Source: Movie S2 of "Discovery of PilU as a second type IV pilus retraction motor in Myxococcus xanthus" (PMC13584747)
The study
Myxococcus xanthus is a rod-shaped soil bacterium with two surface motility systems: adventurous (A) motility, and social (S) motility, which uses type IV pili that extend, attach and retract. The authors study genes related to the pilus retraction ATPase PilT and compare the motility of several pil mutants, with and without added calcium.

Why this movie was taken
It belongs to a set of single-cell time-lapse recordings of a parent strain and pil mutants, all lacking A-motility. This one shows the ΔpilA mutant; pilA encodes the major pilin, the main subunit of the pilus fibre. Cells were spotted on a 0.5% agar pad with 0.5% CTT medium and 2 mM CaCl2 and kept at 33°C for 1 h in a humid chamber before imaging (60× oil objective). It is a single label-free view with no fluorescent marker; cells are dark rods, single or in groups. Frames are 16 s apart over about 30 min (108 frames in the file). No clock is printed. Scale bar 20 µm.

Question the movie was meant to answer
Under these conditions, do individual ΔpilA cells move during the recording, and if so how many and in what way?

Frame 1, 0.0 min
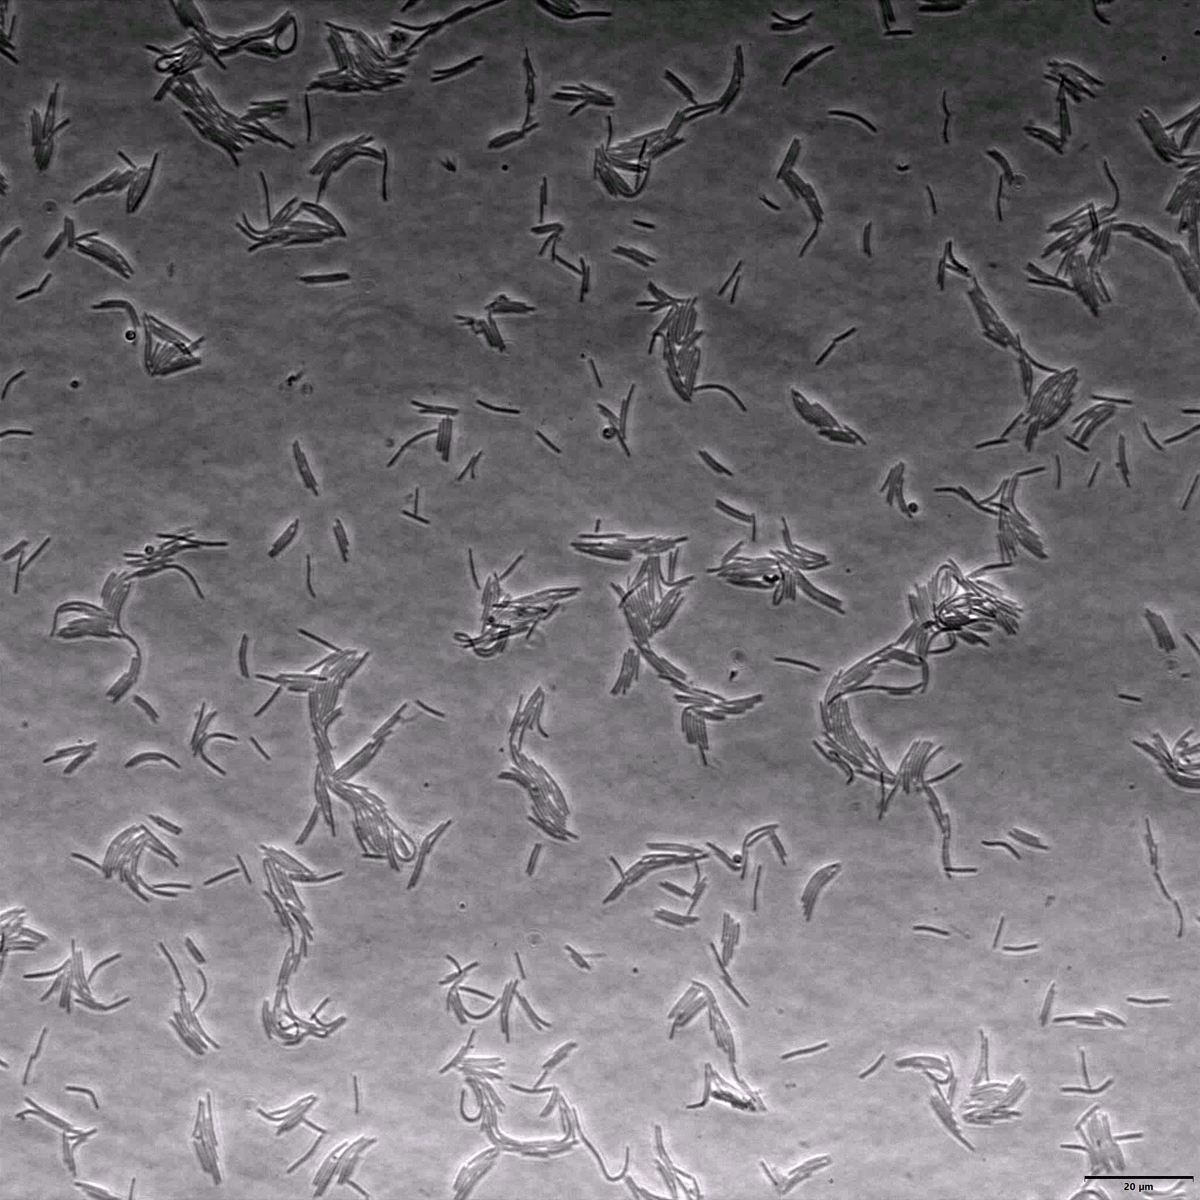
These Myxococcus xanthus cells have been stripped of the known engines for crossing a surface. Normally, A-motility drives cells with adhesion complexes that grip the substrate, while S-motility works like a grappling hook: a pilus built mainly of PilA extends from the leading pole, sticks to a surface or to polysaccharide on a neighbour, and is pulled in as the retraction ATPase PilT powers its disassembly. The whole strain set lacks A-motility, and deleting pilA removes the main fibre subunit, so the simplest expectation is that cells stay put. The recording tests whether that holds for individual cells on soft agar with 2 mM calcium, or whether some movement survives without the normal pilus.

After an hour on the pad, the cells are intact, slender rods, many several micrometres long, lying both alone and in side-by-side rafts, bent chains and a few loops. The isolated cells are the cleanest test, since a neighbour cannot push or drag them. The rafts probably reflect cohesion, settling together or division without separation; they do not prove earlier migration. A single frame cannot show motility, so displacement along the cell's long axis, distinct from drift or growth, will be the evidence to look for.

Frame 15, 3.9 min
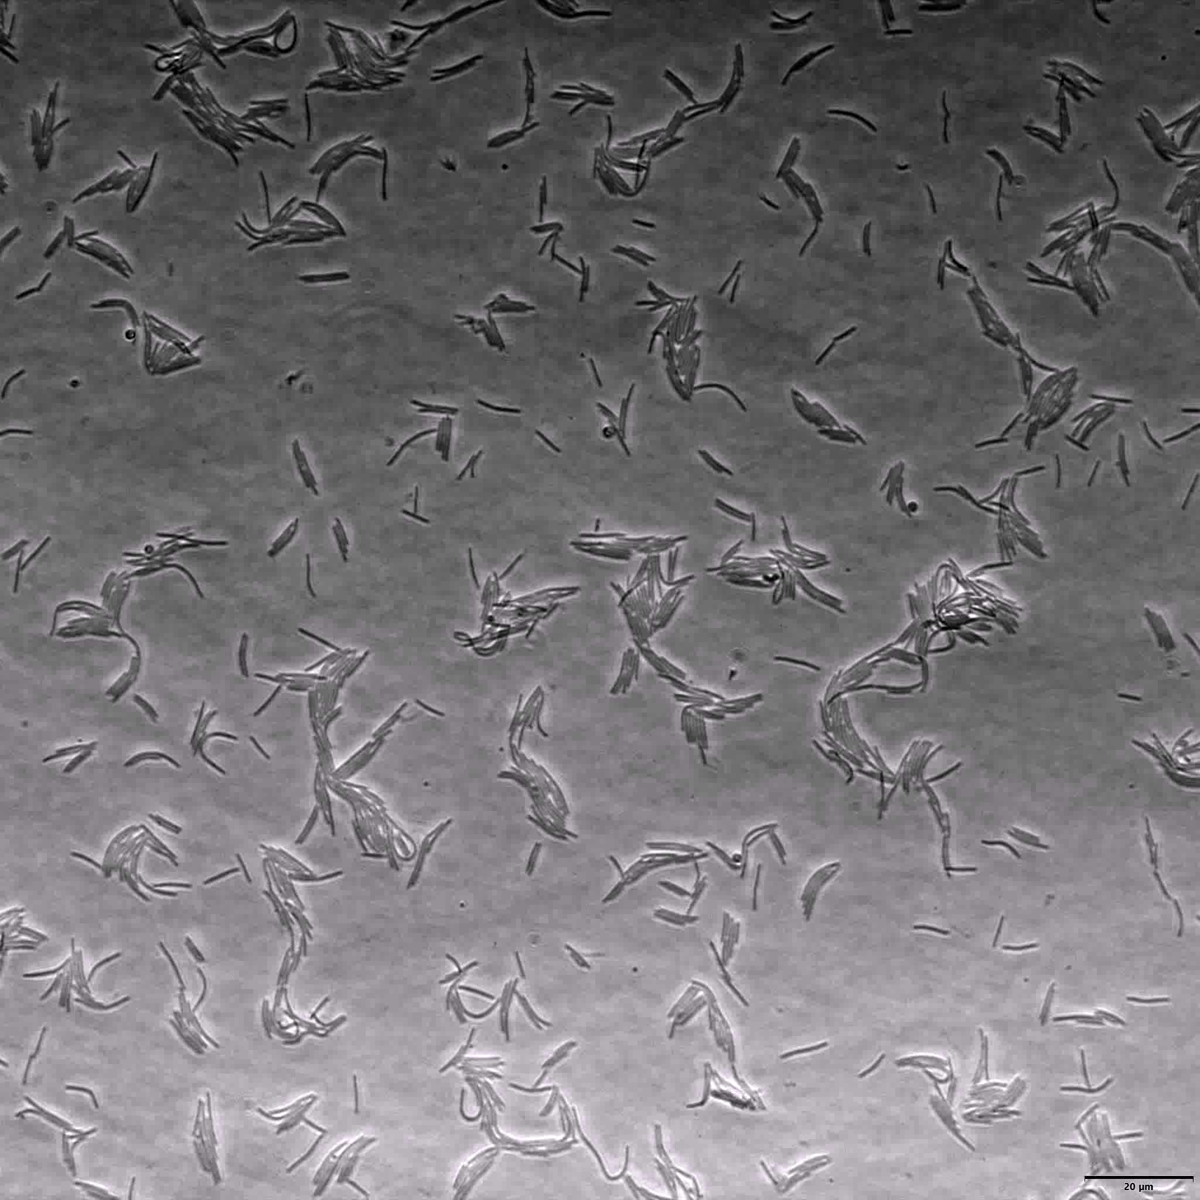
No ΔpilA cell travels in these four minutes, but probably two cells die. Within a large raft one rod collapses into a dark, rounded body about 2 µm across at 2.5 to 2.8 min and is gone by 3.1 min, leaving a gap; at about the same time a rod projecting from a second large group shrinks to its base and disappears. A rod can round up this fast only if its cell wall stops holding the shape, so these are most likely lysis events. In *Pseudomonas* biofilms, rods turn round within seconds and usually burst within a minute (PMC4834629). Spore formation takes hours and leaves a persistent round cell, so it does not fit.

The living cells hold still: lone rods do not advance, turn or reverse, and the rafts otherwise keep their outlines. In other work, motile *M. xanthus* typically glides at a few micrometres per minute, so slow, persistent movement should have carried a cell a body length or more. This supports the simple expectation that, without PilA, PilT has no normal fibre to retract.

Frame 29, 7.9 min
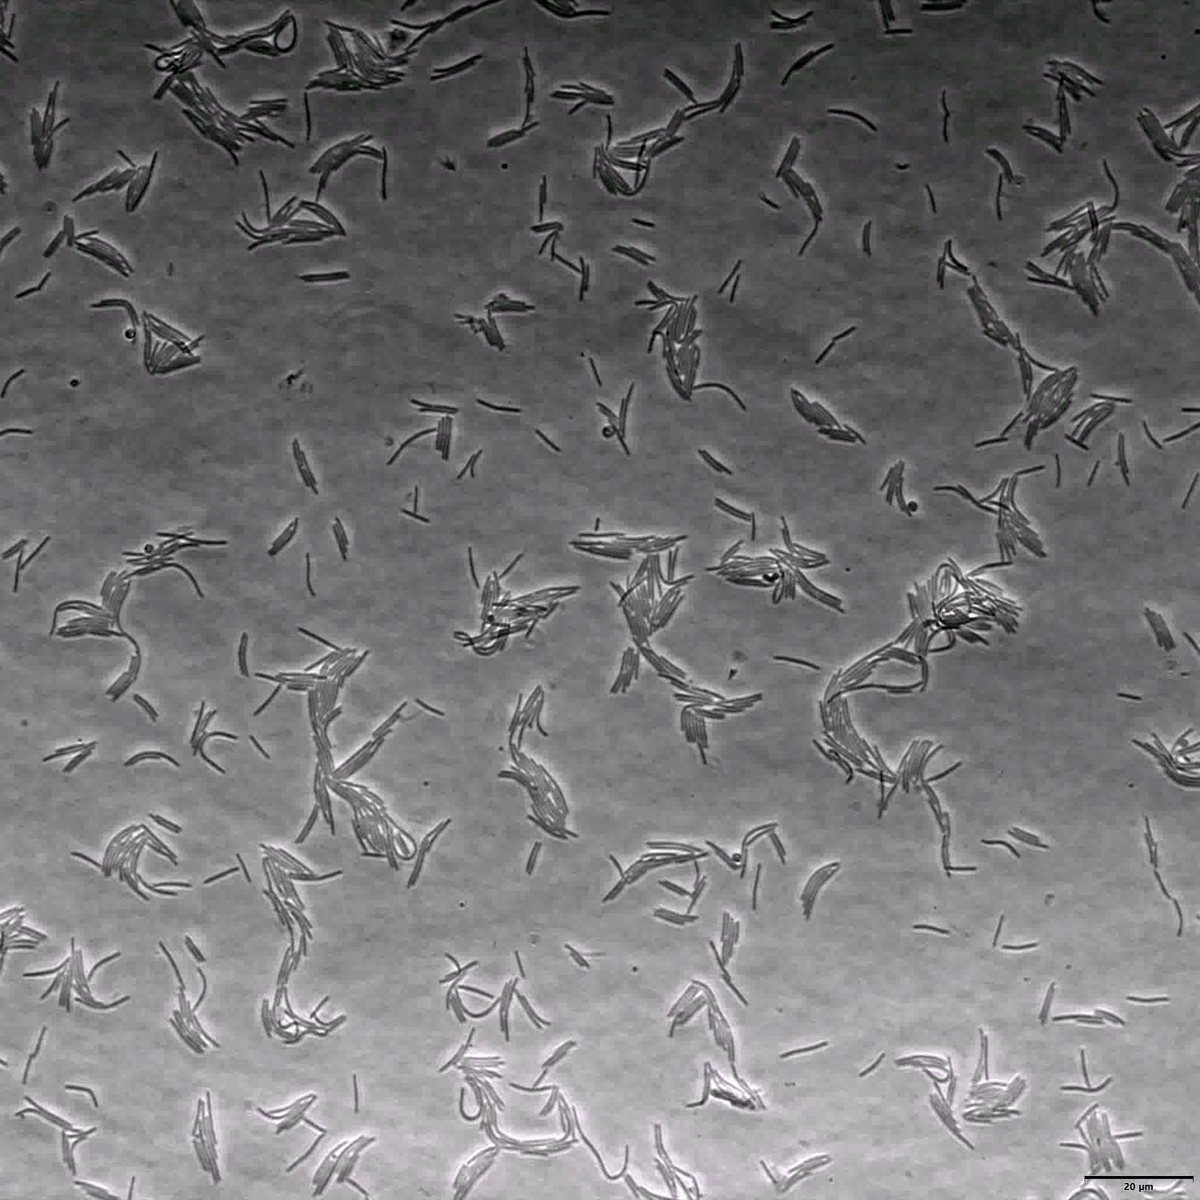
The ΔpilA cells are still not translocating. Nearly eight minutes in, I can find no rod, alone or in a group, that has shifted along its axis, and the intermediate positions match too, so a visible out-and-back excursion that cancels itself is unlikely. In other work, *M. xanthus* cells reverse roughly every several minutes, so cells with a working engine would probably have had time for a run and perhaps a reversal.

The rafts add a useful test. S-motility normally works best among neighbours, whose exopolysaccharide gives pili something to grip and triggers retraction, yet the touching cells stay as fixed as the isolated ones. Shortage of nearby partners therefore cannot explain the stillness. Loss of the pilin fibre is the simplest explanation, although pilA mutants elsewhere also make less exopolysaccharide, and this movie cannot separate the two effects.

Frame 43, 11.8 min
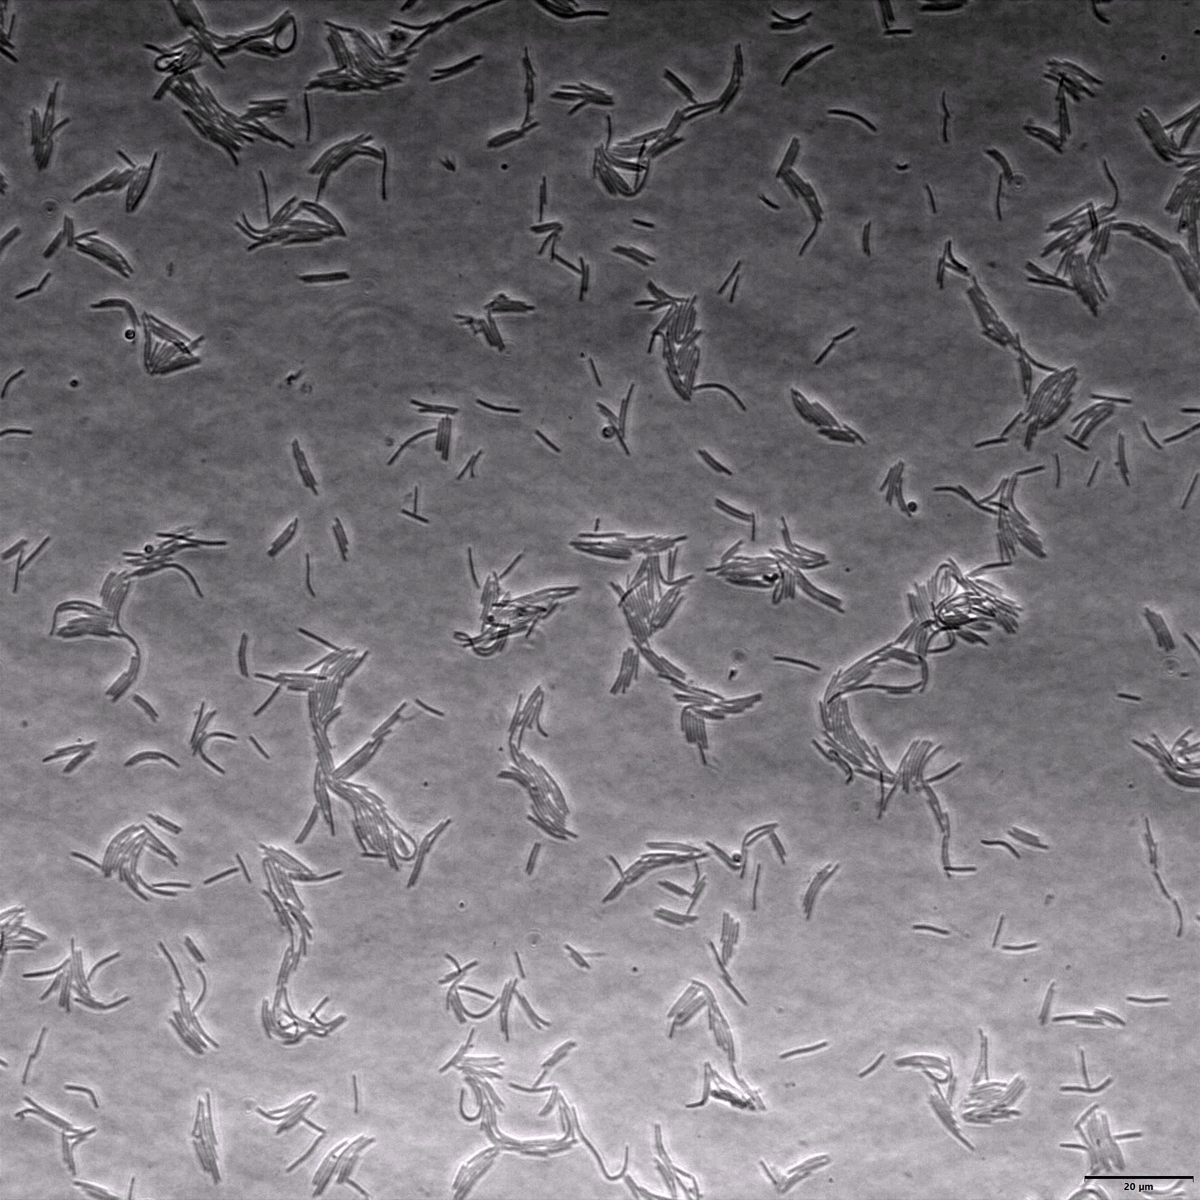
One ΔpilA cell dies in a small crescent-shaped raft, which is this interval's main event. From about 8.1 min the outermost rod peels away along its middle and bows outward, its two ends still touching the raft, until about 9.2 min. By 9.5 to 9.8 min it has collapsed into dark rounded bodies, and by 10.1 min only faint specks remain; the raft is left one cell narrower.

A rod pinned at both ends bows out if it lengthens or its wall softens, and it rounds up when the wall no longer resists turgor. The sequence therefore fits wall failure followed by lysis, which would also explain why the cell does not return. It does not look like pilus retraction, which should pull an intact cell forward from one pole. The trigger is not visible: an internal lytic enzyme, a toxin from a neighbour or damage during spotting are all possible. The remaining raft members, the lone rods and the larger groups do not translocate.

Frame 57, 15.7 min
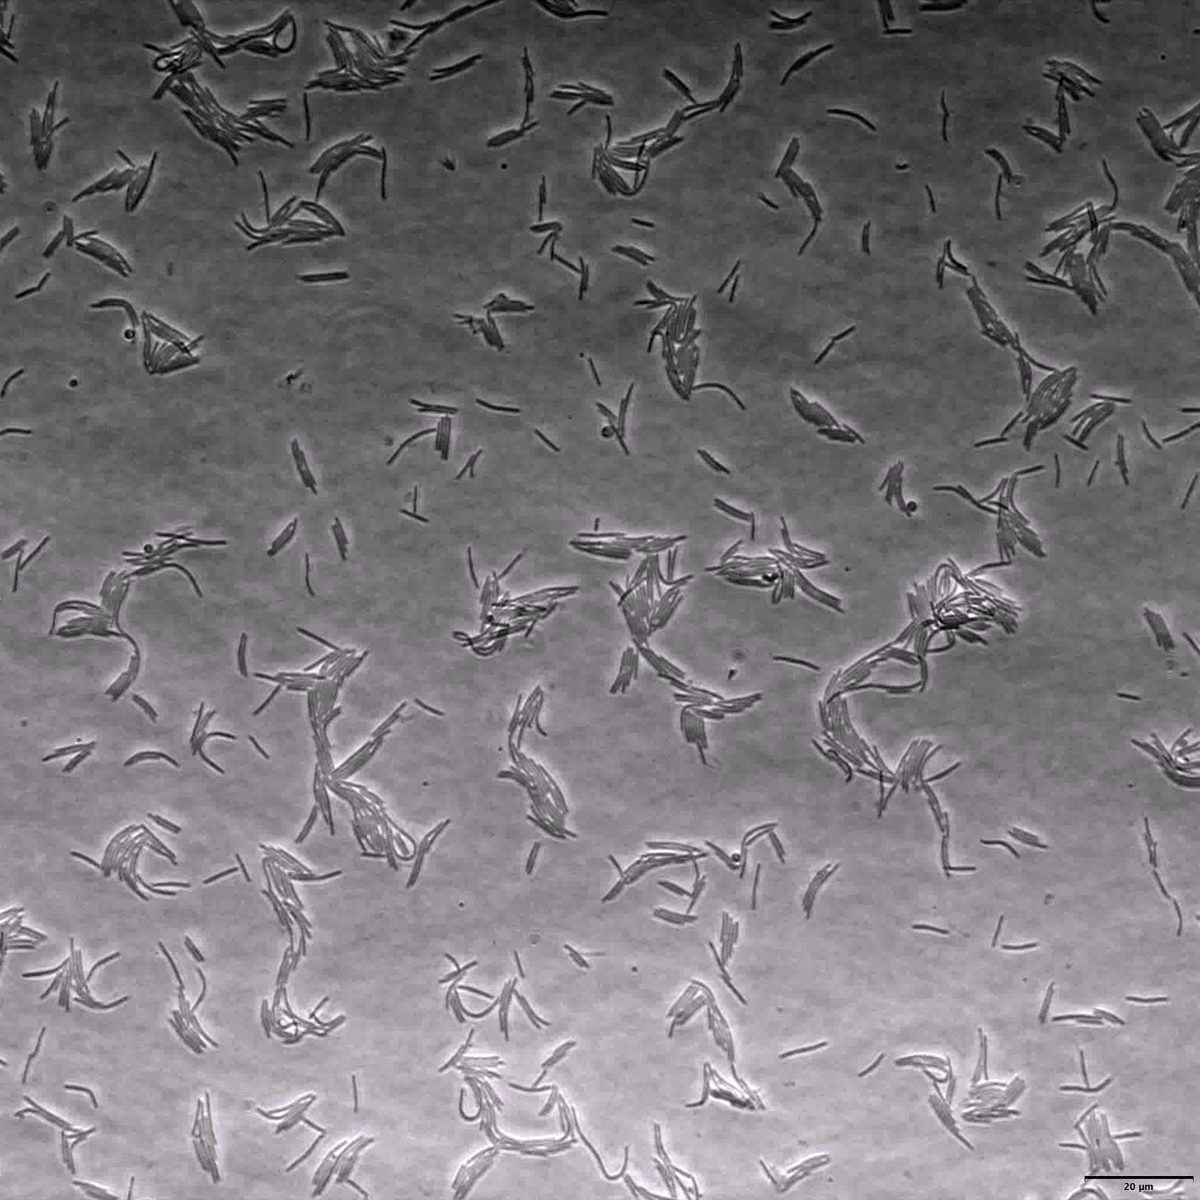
The ΔpilA cells remain in place past the halfway point. I can find no rod, isolated or grouped, that advances or reverses, and no further cell rounds up or disappears. The crescent raft that lost a member keeps its narrower outline, and its neighbours do not move into the vacated space, as motile cells might. Loss of a cell from the raft has therefore changed its shape without setting the survivors in motion.

The curved cells add a clue about what holds them. A rod-shaped cell wall is elastic, so a cell bent into an arc or loop tends to straighten unless something resists, yet these bends persist unchanged. Adhesion to the agar or neighbours, with capillary pull from the thin liquid film, probably provides that hold, though some curvature could be built into the wall. The cells therefore seem to lack propulsion and also to be fairly firmly seated, so even thermal jostling barely shows.

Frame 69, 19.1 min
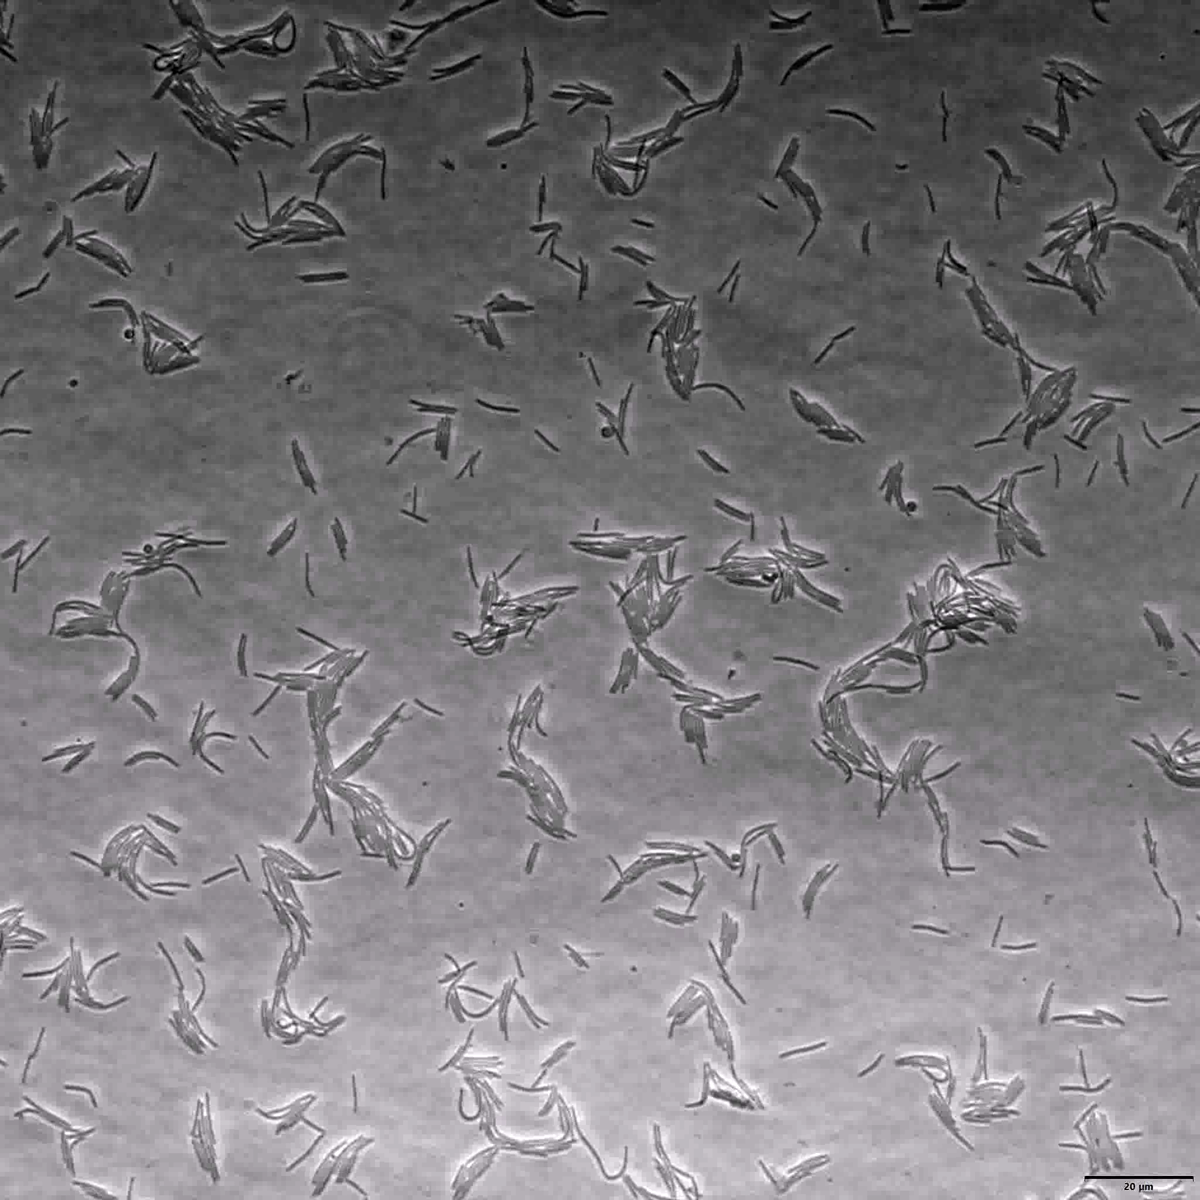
The ΔpilA cells still do not translocate. Between 15.7 and 19.1 min isolated rods, rafts and chains keep their positions, apart from submicrometre settling inside one elongated raft, and no cell rounds up or is lost. A steady advance of about half a micrometre should be detectable here, so any sustained movement must be below roughly 0.15 µm per minute, at least ten times slower than the gliding usually reported for motile cells.

That limit bears on what remains of the pilus machine. The pilA deletion should leave the pole-based assembly complex and PilT largely intact, and minor pilins may still prime assembly. Without major pilin to extend the fibre, though, PilT would have nothing long enough to reach and pull on a surface. Calcium could strengthen adhesion or alter pilus function, but it has not visibly replaced that missing fibre. Very rare, brief movements remain possible in the last third.

